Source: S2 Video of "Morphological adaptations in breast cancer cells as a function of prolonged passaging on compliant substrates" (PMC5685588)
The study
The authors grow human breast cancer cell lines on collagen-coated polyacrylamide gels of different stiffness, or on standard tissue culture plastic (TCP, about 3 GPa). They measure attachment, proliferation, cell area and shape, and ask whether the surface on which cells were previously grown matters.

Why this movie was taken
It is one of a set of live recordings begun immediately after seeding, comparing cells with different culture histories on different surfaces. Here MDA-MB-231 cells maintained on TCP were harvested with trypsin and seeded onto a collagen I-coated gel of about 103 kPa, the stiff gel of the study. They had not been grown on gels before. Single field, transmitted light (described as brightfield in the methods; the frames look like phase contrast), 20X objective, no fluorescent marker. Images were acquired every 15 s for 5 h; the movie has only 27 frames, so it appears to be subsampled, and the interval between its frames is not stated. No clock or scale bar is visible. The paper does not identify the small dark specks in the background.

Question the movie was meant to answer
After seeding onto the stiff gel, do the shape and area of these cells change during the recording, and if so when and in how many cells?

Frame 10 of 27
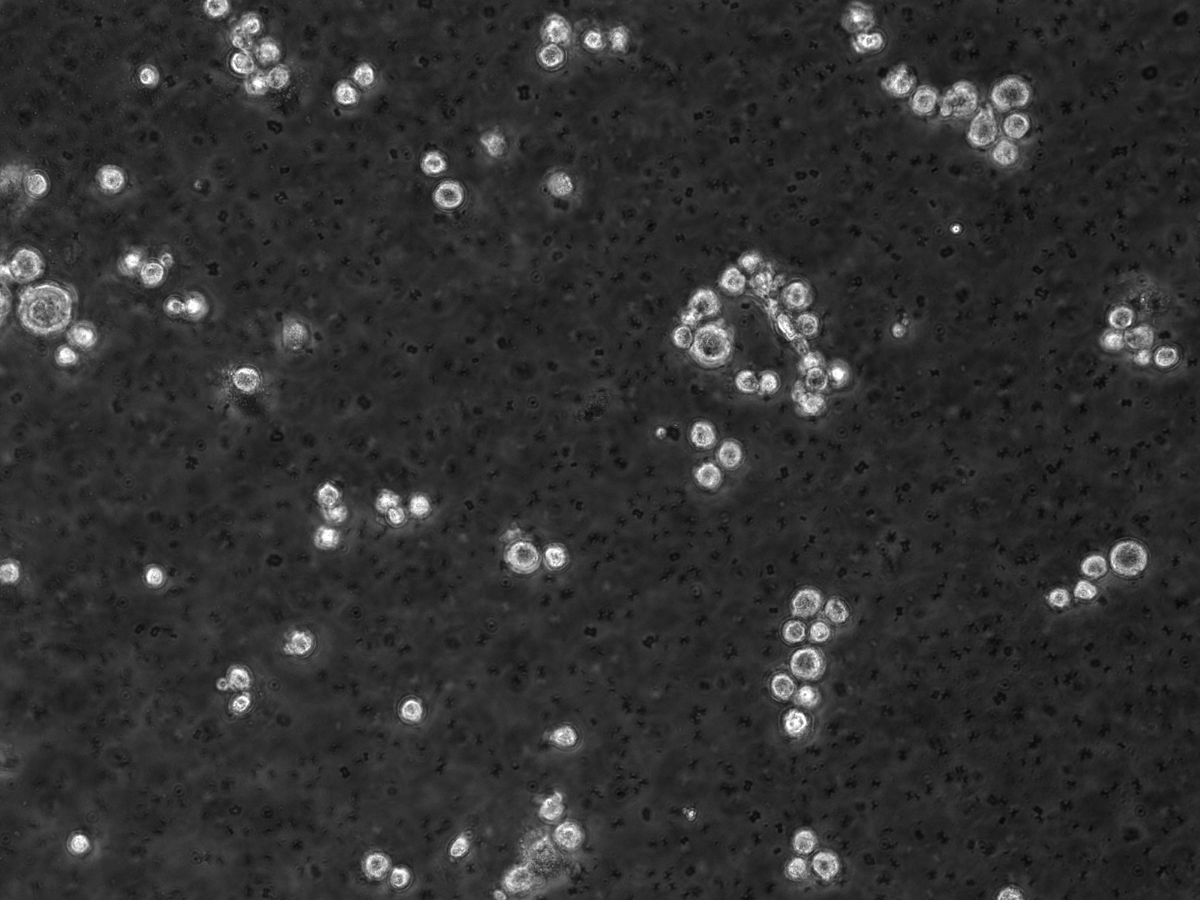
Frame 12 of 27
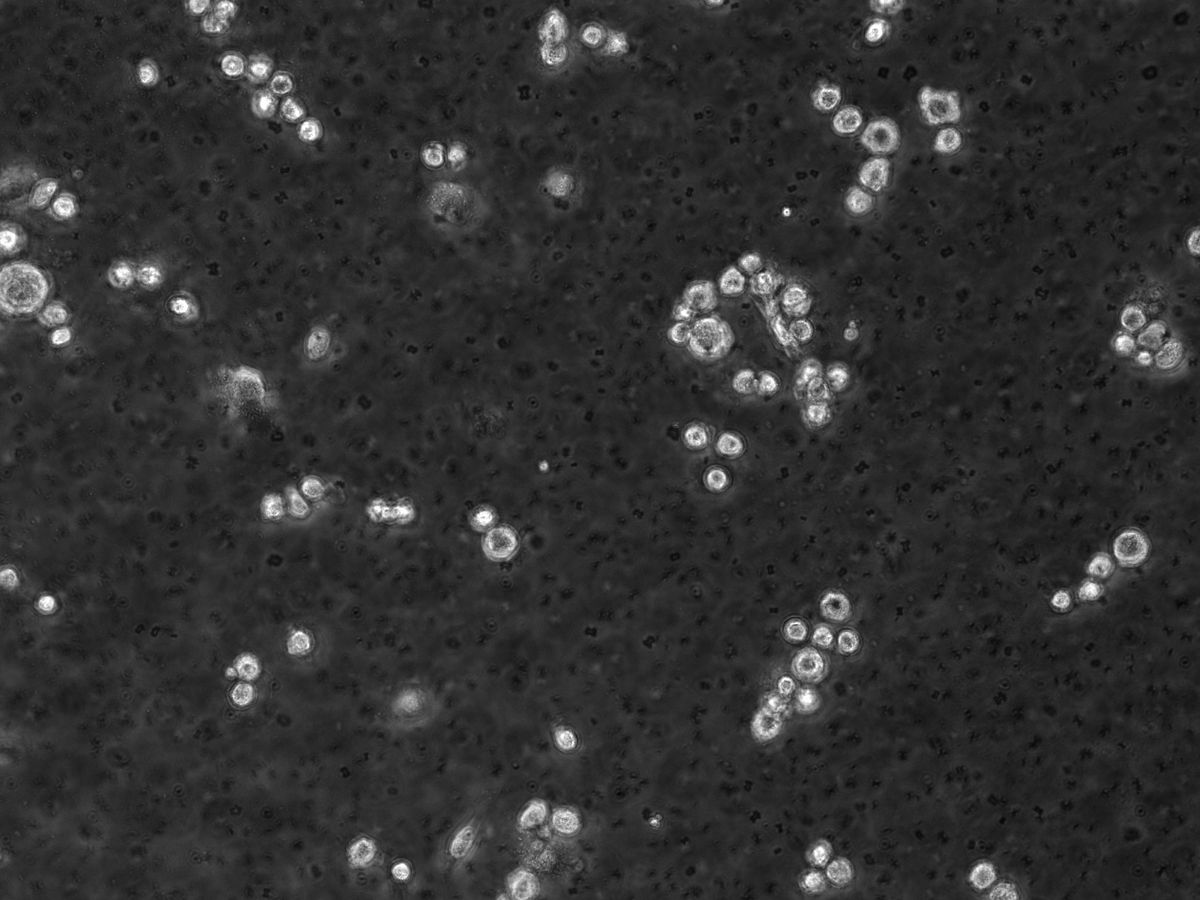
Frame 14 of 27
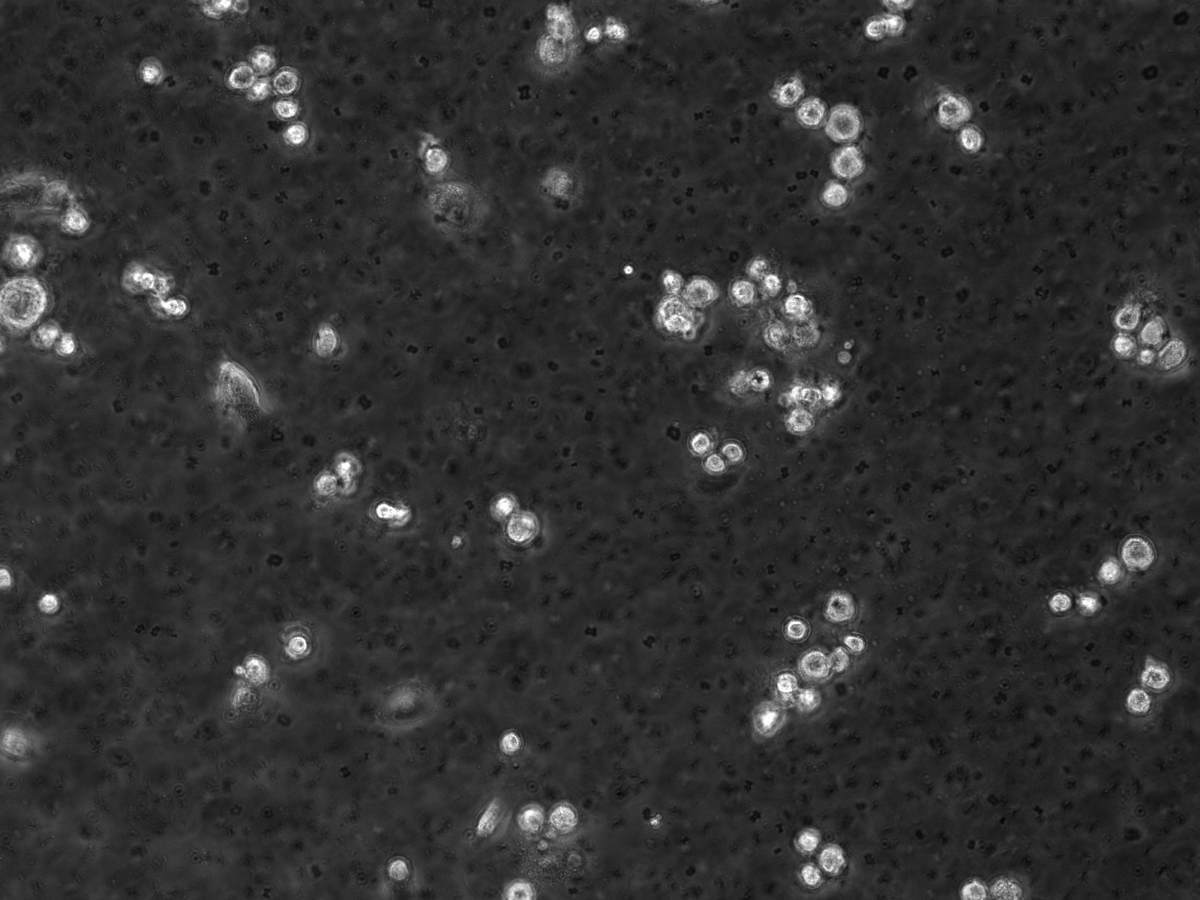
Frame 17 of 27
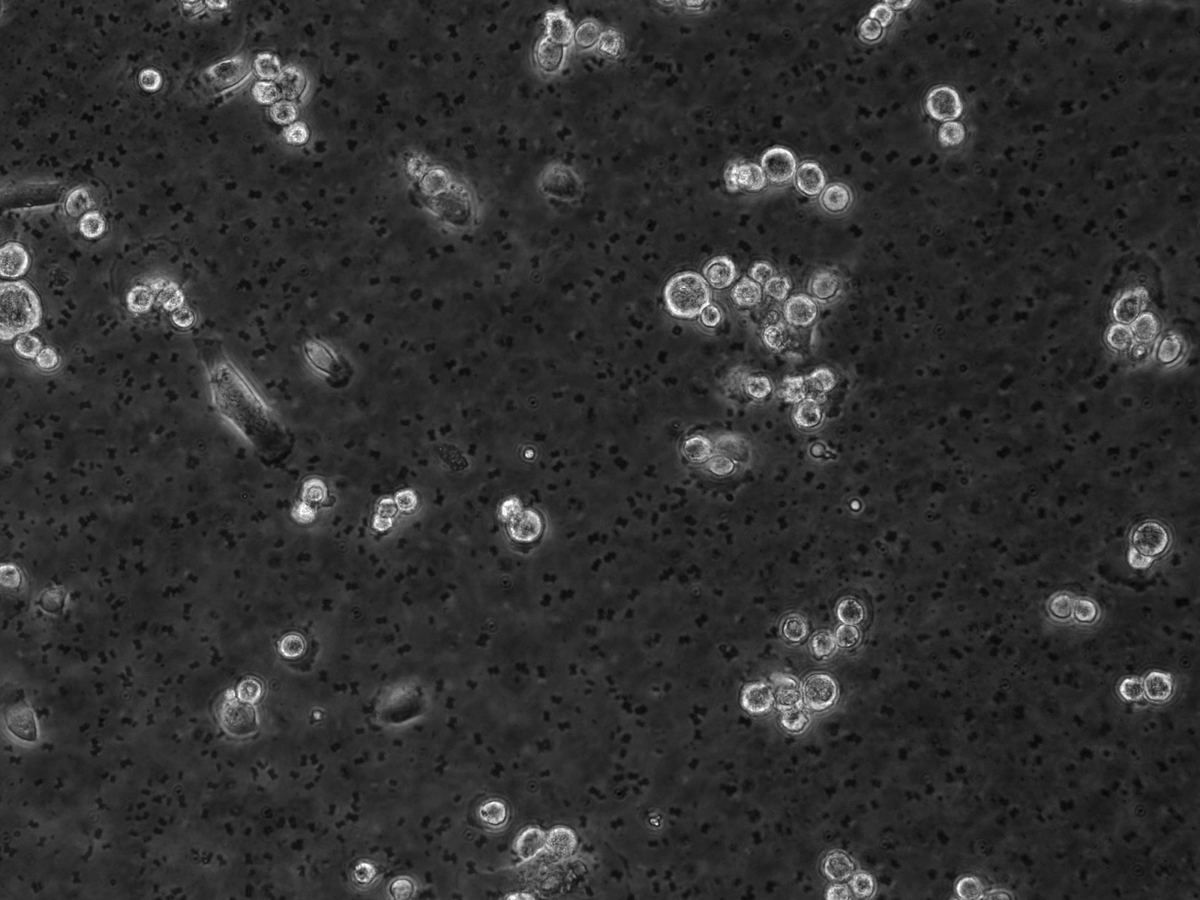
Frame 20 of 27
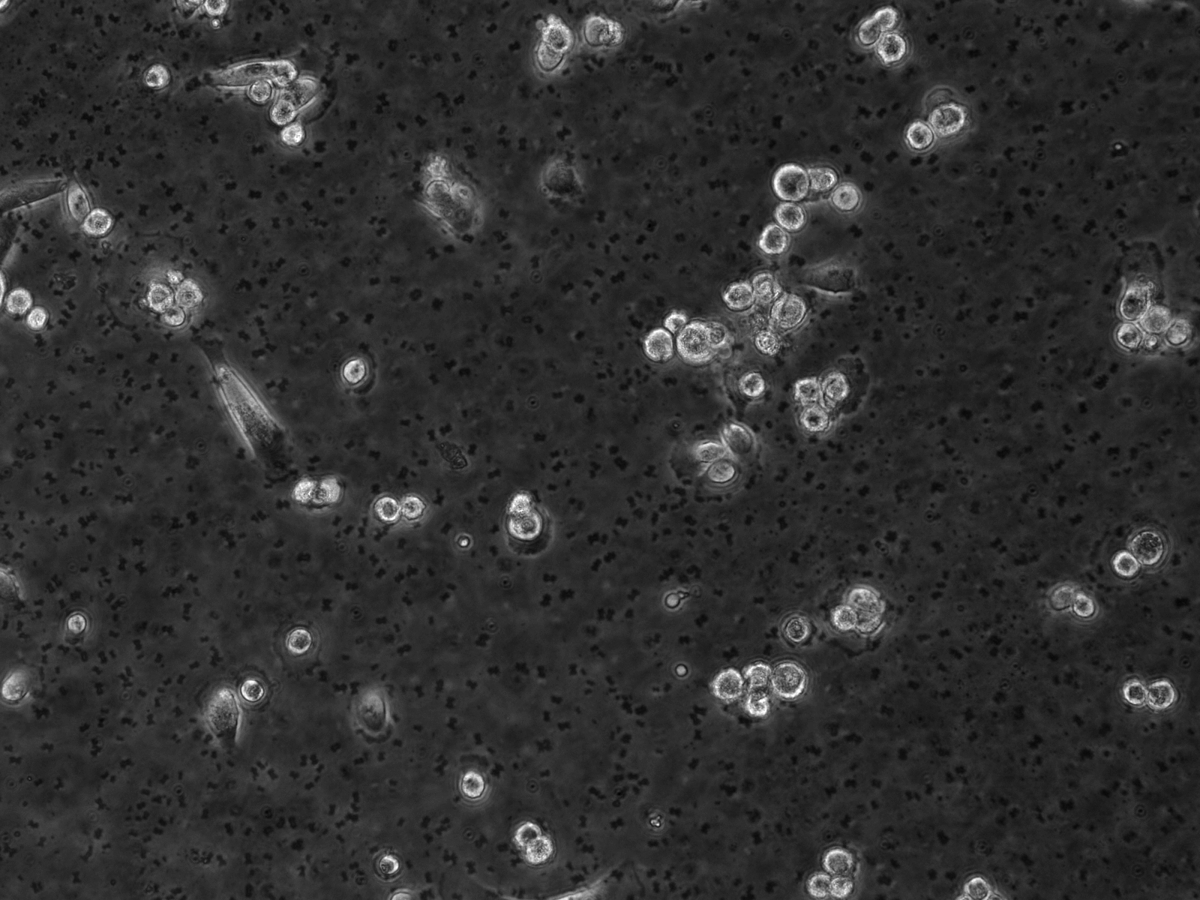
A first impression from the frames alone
Tiny particles follow a shared, smooth path past cells that no longer move, showing that flow persists after cell drift has fallen. Seen: one tiny bright particle moves leftward in fairly even steps over frames 10-13, then curves down and left until about frame 18. A second particle moves down and left over frames 10-14 and passes through nearly the same place where the first comes to rest. From about frame 19 or 20 to 26 the first stays almost fixed, then shifts slightly in frame 27. Many cells along the route hold position meanwhile. Inference: a slow, coherent flow persists in frames 10-18, so the drop in cell drift is not simply the liquid becoming still. This gives the movie an internal control for anchorage, which the earlier notes lacked. The particles may travel at a different height from the cells, and linking them between frames is a judgement.

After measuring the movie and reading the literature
Debris keeps drifting while few cells follow it
Tiny particles kept drifting one way across the gel until the last frame, while few of the nearby cells that could be tracked went with them, so the cells' reduced drift is not simply the liquid becoming still, although whether each cell had stuck was not tested.

Missing tests come first. Nobody has measured the particles' height, added beads, or tested whether a still cell resists detachment. Adhesion here is an inference.

A round cell may be still after seeding because it has stuck or because the liquid is still. The first reader proposed that drifting specks separate these. The drift is real. Particle A crosses the field and parks within about 4 px from frame 20 to 26; B passes about 7 px from that site. Two more, C and D, carry the motion on to frame 27, while A is parked. All 4 of 4 particles, over 33 moving steps, share a heading that turns with time. A and B turn over the same frames in different places, so the curve is a changing flow, not a fixed channel. The gel moves by no more than about 1 px, and shuffled frames almost never give such tracks. Flow therefore outlasts the fall in cell drift.

The cell half of the claim is weaker. In a wide test of cells within 150 px of a moving particle, only 10 of 92 matched cell-steps followed it by more than half its step. But only 36 of 92 were truly still (under 6 px), 10 of 46 in the brighter, rounder half, and 48 of 140 could not be matched. A stricter, more favourable test gave 24 of 44 still. Thus few trackable cells follow the flow, yet a still majority is not shown.

Does the flow reach the cells? One raft of round cells drifted beside A at frames 10-11. Its end cell then stayed put in frames 13-18 while the others swung round, one step matching A's. That suggests a pinned round cell. It is one raft; it pointed above the flow direction for several frames, and a chain in S4 pointed against the drift there. Active rearrangement remains possible.

Tracer drift repeats clearly in S4 on the soft gel, where 1 of 19 matched cell-steps followed it and 7 of 19 were still. S3 and S5 are too sparse, and S1 has no tracers.

Figures 2, 8 and 9 and the Methods show endpoint attachment, selected frames and spreading area, not flow or anchorage time. Flow redistributing unattached cells is known, as is arrest before spreading under imposed shear. What remains is a modest practical control. The decisive experiment is the full 15 s recording with settled beads, scoring each cell against beads at its own focal height.

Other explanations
1. Tracers ride above the cells and flow at most cells is weak: about 20%. For: no z data; A's ring pattern differs slightly between moving and stuck. Against: one raft moved with A at f10-11; A was caught.
2. Cells are held by neighbours or high drag in aggregates without binding the gel themselves: about 35% as a contributor, overlapping with part 2. For: many are in groups. Against: the raft drifted while intact until f11.
3. Raft swing is active cell rearrangement, not flow: about 35%. For: lag in alignment, folding after f20, opposite chain in S4. Against: the f14-15 step matches A.
4. Stage drift or wrong links: under 3%.
5. Brownian motion for the mean drift: under 3%; it may explain step scatter.
6. Flow also slowed before f10: cannot be excluded, early tracers were not linkable.

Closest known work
PMC6237340 (opened), nearest: states that fluid flow and convection redistribute seeded cells before they attach. Same: flow in the dish moves unattached cells. Differs: no tracer tracking in a time-lapse. PMC2363138 (opened): colon cancer cells arrest round under imposed shear on laminin, then spread. Same: arrest before spreading. Differs: pumped flow, measured arrest. PMC4728493 and PMC5349612: search abstracts only, flow adhesion methods. What is left as new is only the use of incidental debris in this published movie as a flow gauge.

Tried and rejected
'Most nearby cells stay put': withdrawn after the wider test (36 of 92; brighter half 10 of 46). Weathervane raft as general: withdrawn, 1 raft, opposite chain in S4. 'Cells on the soft gel hold while tracers move': narrowed, S4 fraction under 6 px ranged 0.11-0.80 between frames and medians reached 19-22 px at f13-15. Fixed curved channel and flow ending at f18: rejected. Stage drift, chance linking: rejected. Early fast tracer f2-7: ambiguous, dropped. Raft anchor after f19: untrackable.

